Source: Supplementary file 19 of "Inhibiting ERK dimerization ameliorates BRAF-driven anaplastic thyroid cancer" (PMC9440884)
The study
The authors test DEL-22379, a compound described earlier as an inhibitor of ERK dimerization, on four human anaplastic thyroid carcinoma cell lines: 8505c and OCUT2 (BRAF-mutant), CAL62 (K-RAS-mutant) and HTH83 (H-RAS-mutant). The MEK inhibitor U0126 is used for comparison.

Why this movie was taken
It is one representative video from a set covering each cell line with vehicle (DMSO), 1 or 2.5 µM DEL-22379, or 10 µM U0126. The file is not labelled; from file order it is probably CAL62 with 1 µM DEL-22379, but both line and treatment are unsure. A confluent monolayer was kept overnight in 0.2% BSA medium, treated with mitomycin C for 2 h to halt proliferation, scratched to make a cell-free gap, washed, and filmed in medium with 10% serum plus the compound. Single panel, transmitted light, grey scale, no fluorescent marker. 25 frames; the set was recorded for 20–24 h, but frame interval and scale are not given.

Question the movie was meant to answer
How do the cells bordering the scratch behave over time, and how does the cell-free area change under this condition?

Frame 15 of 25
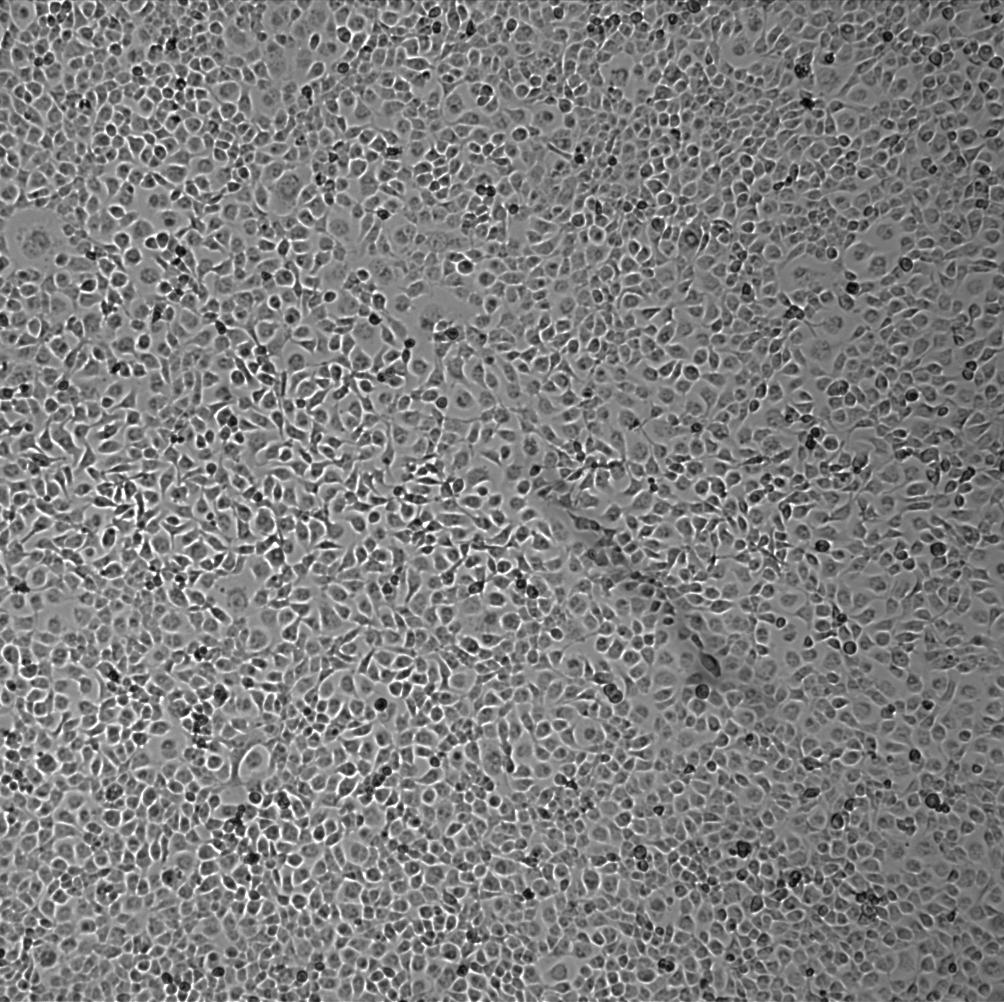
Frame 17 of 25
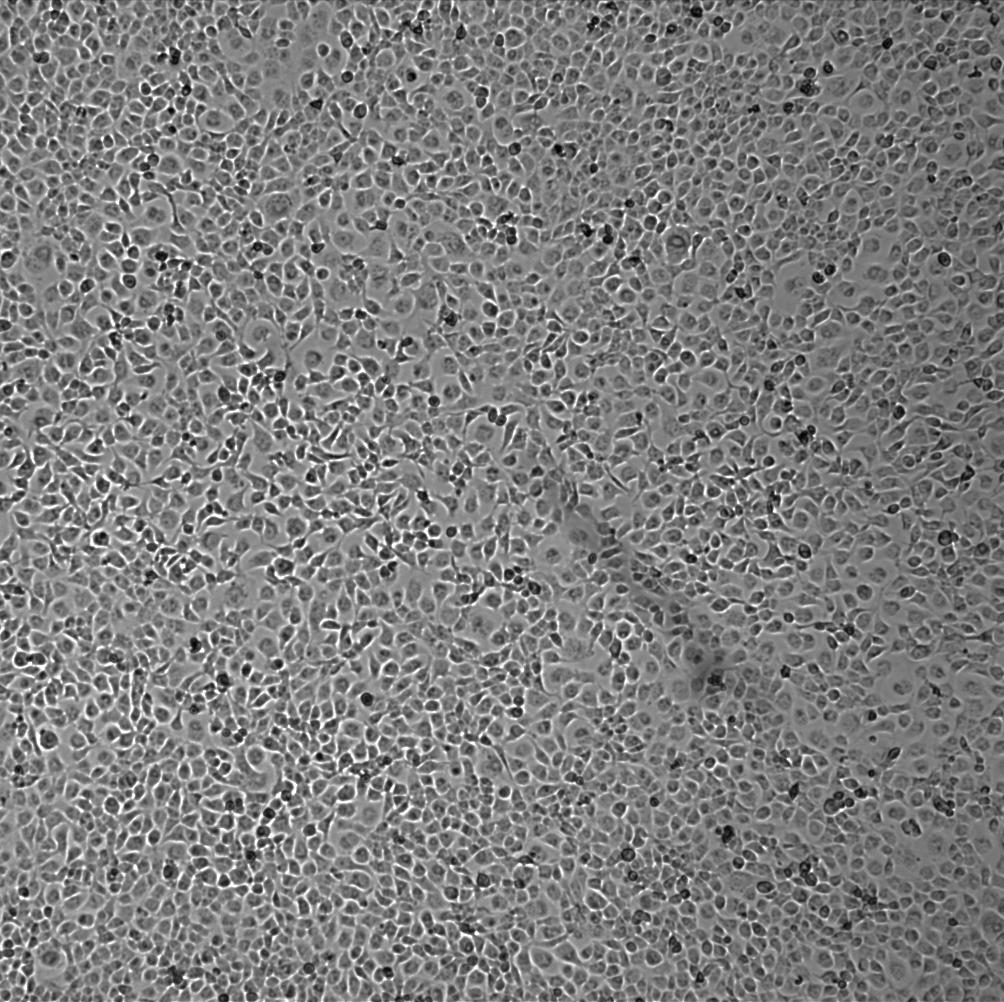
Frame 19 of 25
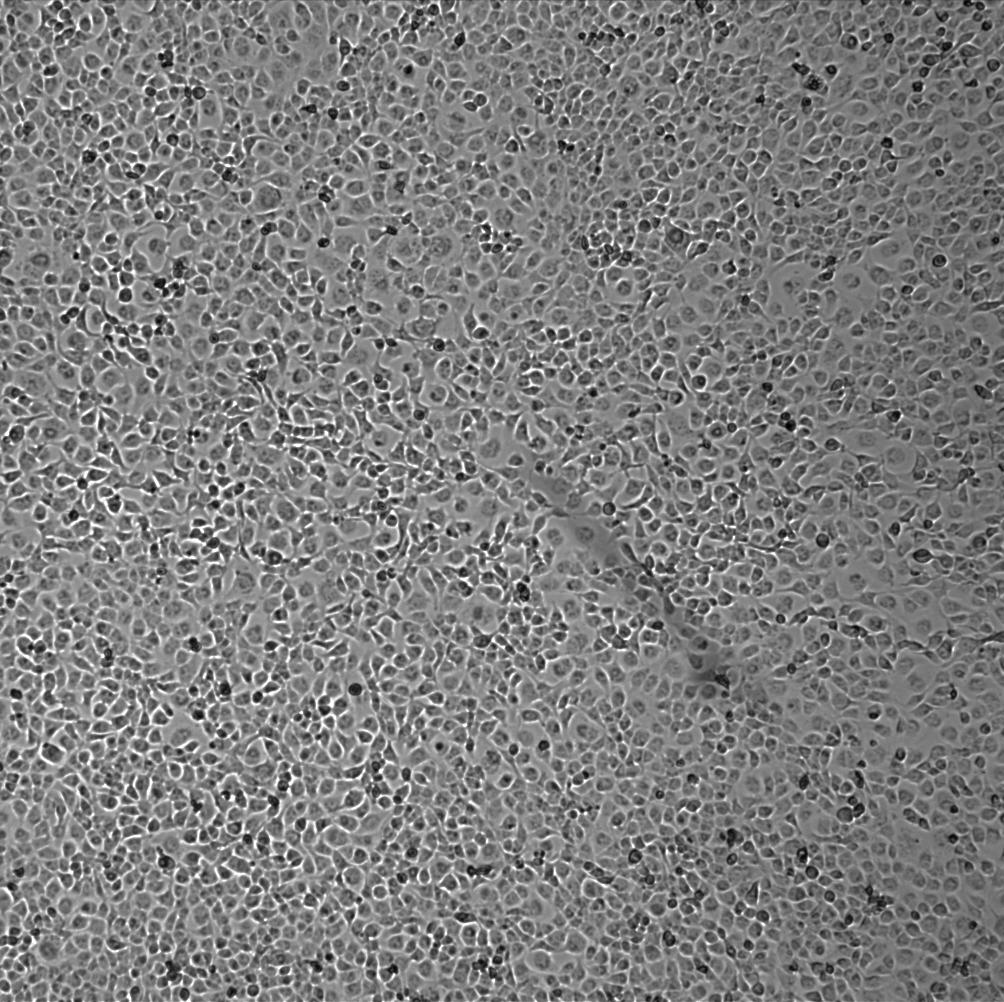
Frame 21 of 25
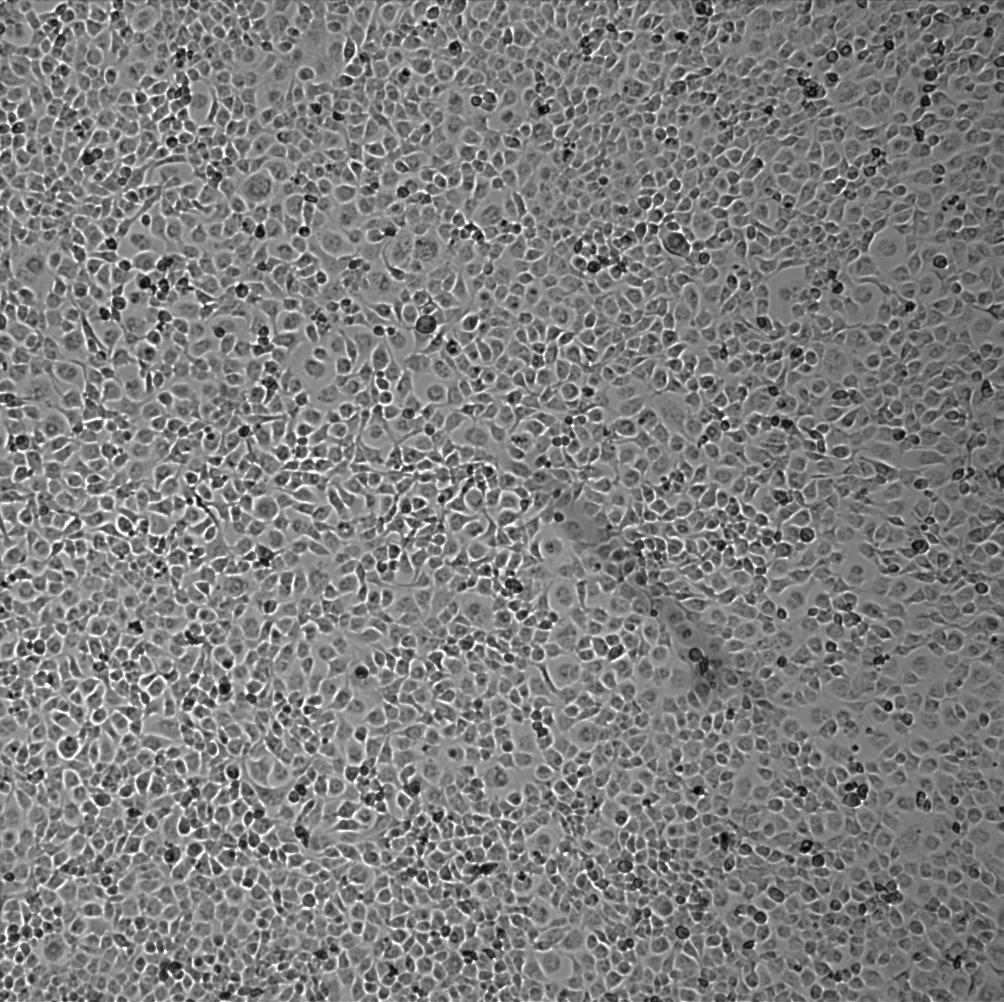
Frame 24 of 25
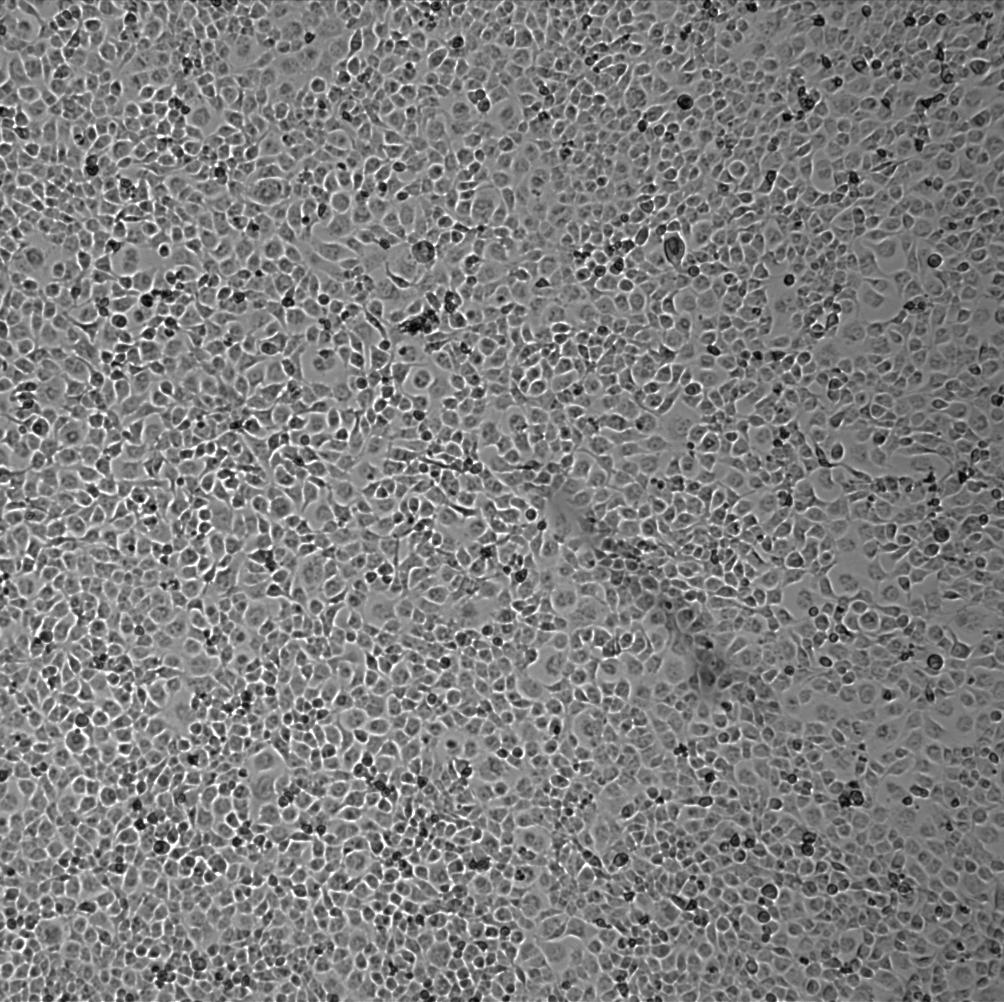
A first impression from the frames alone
A giant cell is repeatedly half-enclosed by its neighbour: possible abortive or reversible cell-in-cell invasion. Seen: one large nucleated cell becomes a bright-rimmed oval (frames 14-15), lies in the curve of a flat granular neighbour (frame 17), is compact again around frames 18 and 22, shares a curved border at frame 21, and has a spread, angular edge by frame 24. Known: carcinoma cells can enter or be engulfed by neighbours (entosis, cannibalism), and contractile differences between cells drive this. Inference: the notes call this retraction and respreading, but the crescent-shaped neighbour and oval contour also fit incomplete enclosure followed by release. Reversible attempts are easily missed in end-point assays. A single focal plane cannot show whether one cell is inside, above or beside the other.

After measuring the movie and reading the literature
Large cell pressed against a flat giant cell
In a crowded, healed cancer-cell sheet, one large bright-edged cell sits against a flat giant neighbour and looks half wrapped in a single snapshot, but the movie cannot show whether either cell ever entered the other.

The test that this idea needs, z-sections or membrane labels showing one cell around another, cannot be run on this movie. What remains is one pair of cells, half wrapped by eye in 1 of 12 frames.

Behind the closed lower margin lies a flat, granular giant cell, visible from about frame 5. From frame 14 a thicker cell with a round nucleus and bright rim is seen against it. The single images are described fairly: an oval in frames 14-15, a cell hooked into a flat neighbour in frame 17, a closed ring in frame 18, a curved shared border in frame 21, a compact oval in frame 22 and an angular cell in frame 24. Traced areas are about 400-670 px2, around the 95th-99th percentile of closed contours in the frames compared. The oval is large; the giant is its flat partner.

Is it one cell throughout? Frames are about an hour apart, inferred from 25 frames and the 24 h in the Methods. By match score, only 4 of 11 links in frames 14-25 beat chance. By match position, 7-8 of 11 agree with the hand track, where about 7% is expected by chance. The second result goes against my first impression that different cells passed through: frames 18-25 are probably one cell, though links 19-22 remain weak. The chain does break at 15-18, where links fail in five or six of six settings. The half-wrapped frame 17 is thus not securely tied to what came before or after.

Nor do the shapes show entry. In frame 21 an S-shaped border separates two similar nucleated bodies, more like pressed neighbours than guest and host. I see no clear vacuole or crescent host nucleus, the usual marks of entosis. Frame 17 would pass a published half-wrapped rule, and frame 18 has a ring with an extra arc, so an attempt cannot be excluded; a thick cell lying over or beside a thin one would look the same.

None of four other movies gave a repeated sequence in a non-exhaustive search; two had nested-looking profiles, one of them more persuasive than the target. Treatments are unlabelled, so nothing can be said about the drug.

The paper measures wound area at 0 and 20 h; the passages and Fig. 3 examined do not mention such pairs. Partial entosis among attached cells and half-invading cells coming out again are in print. Verdict: real shapes, most likely ordinary crowding and shape change; enclosure and its cause untested; low interest.

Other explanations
1. Abortive or reversible cell-in-cell invasion (about 8%). For: frame 17 hook, frame 18 ring and arc, later angular shape. Against: no clear vacuole or crescent host nucleus; frame 21 looks side by side; links 15-16, 16-17 and 17-18 mostly fail; no z information.
2. Different cells occupying the outline, in frames 15-18 (possible inside the main explanation; not excluded). For: failed links. Against: a similar oval at the same spot and positional agreement in 7-8 of 11 links.
3. Slippage over or under (inside the main explanation). Cannot be told from 1 in one focal plane.
4. Binucleation or incomplete division giving the two bodies of frame 21 (about 8%). For: two similar nuclei in one outline. Against: no mitotic figure seen in frames 18-20, mitomycin C pre-treatment.
5. Compression or focus artefact (under 4%). Against: stable focus measure and strong rims over many frames.

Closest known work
Nearest: PMC10190626 (opened by passages), entosis in MCF7. Half-invading cells go on inward with calcium but emerge after EGTA; almost fully engulfed pairs do not separate; cells wrapped at least halfway were scored as entosis. Same: partial, reversible enclosure. Differs: labelled, imposed calcium removal. Left as new here, if real: the same happening spontaneously in an attached thyroid line, which this movie does not show.
PMC5505699 (opened by passages): entosis among adherent cells, with partially and completely formed structures in taxol-treated MCF7. Differs: confocal, mitotic inner cells.
PMC7563411 (opened by passages): review; inner cells can escape intact; crescent outer nucleus and vacuole are the marks.
PMC10907354 (abstract only): the same marks.
No thyroid-line report in searches 20, 26, 32; limited search.

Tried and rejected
Local phase correlation: unstable, not usable for tracking. Gap from rim to next ridge: 0.60-0.88 in every frame, not discriminating. Flat-surroundings score: overlaps ordinary cells. Static-streak tracking control: failed. My first reading that frames 19-22 have no link was too strong: scores are weak, but positions agree in most settings. Automated search for large contours in other movies: many hits were merged cells, so no frequency can be given. Nested-looking cells in other12 became clustered or side-by-side profiles when followed. In other11 a dark round cell with ring or crescent content in frames 13-17, and dark inclusions in a cell at that site in 18-22, looks more like cell-in-cell or a dying inclusion than the target; unlabelled, one case, not counted as a finding.

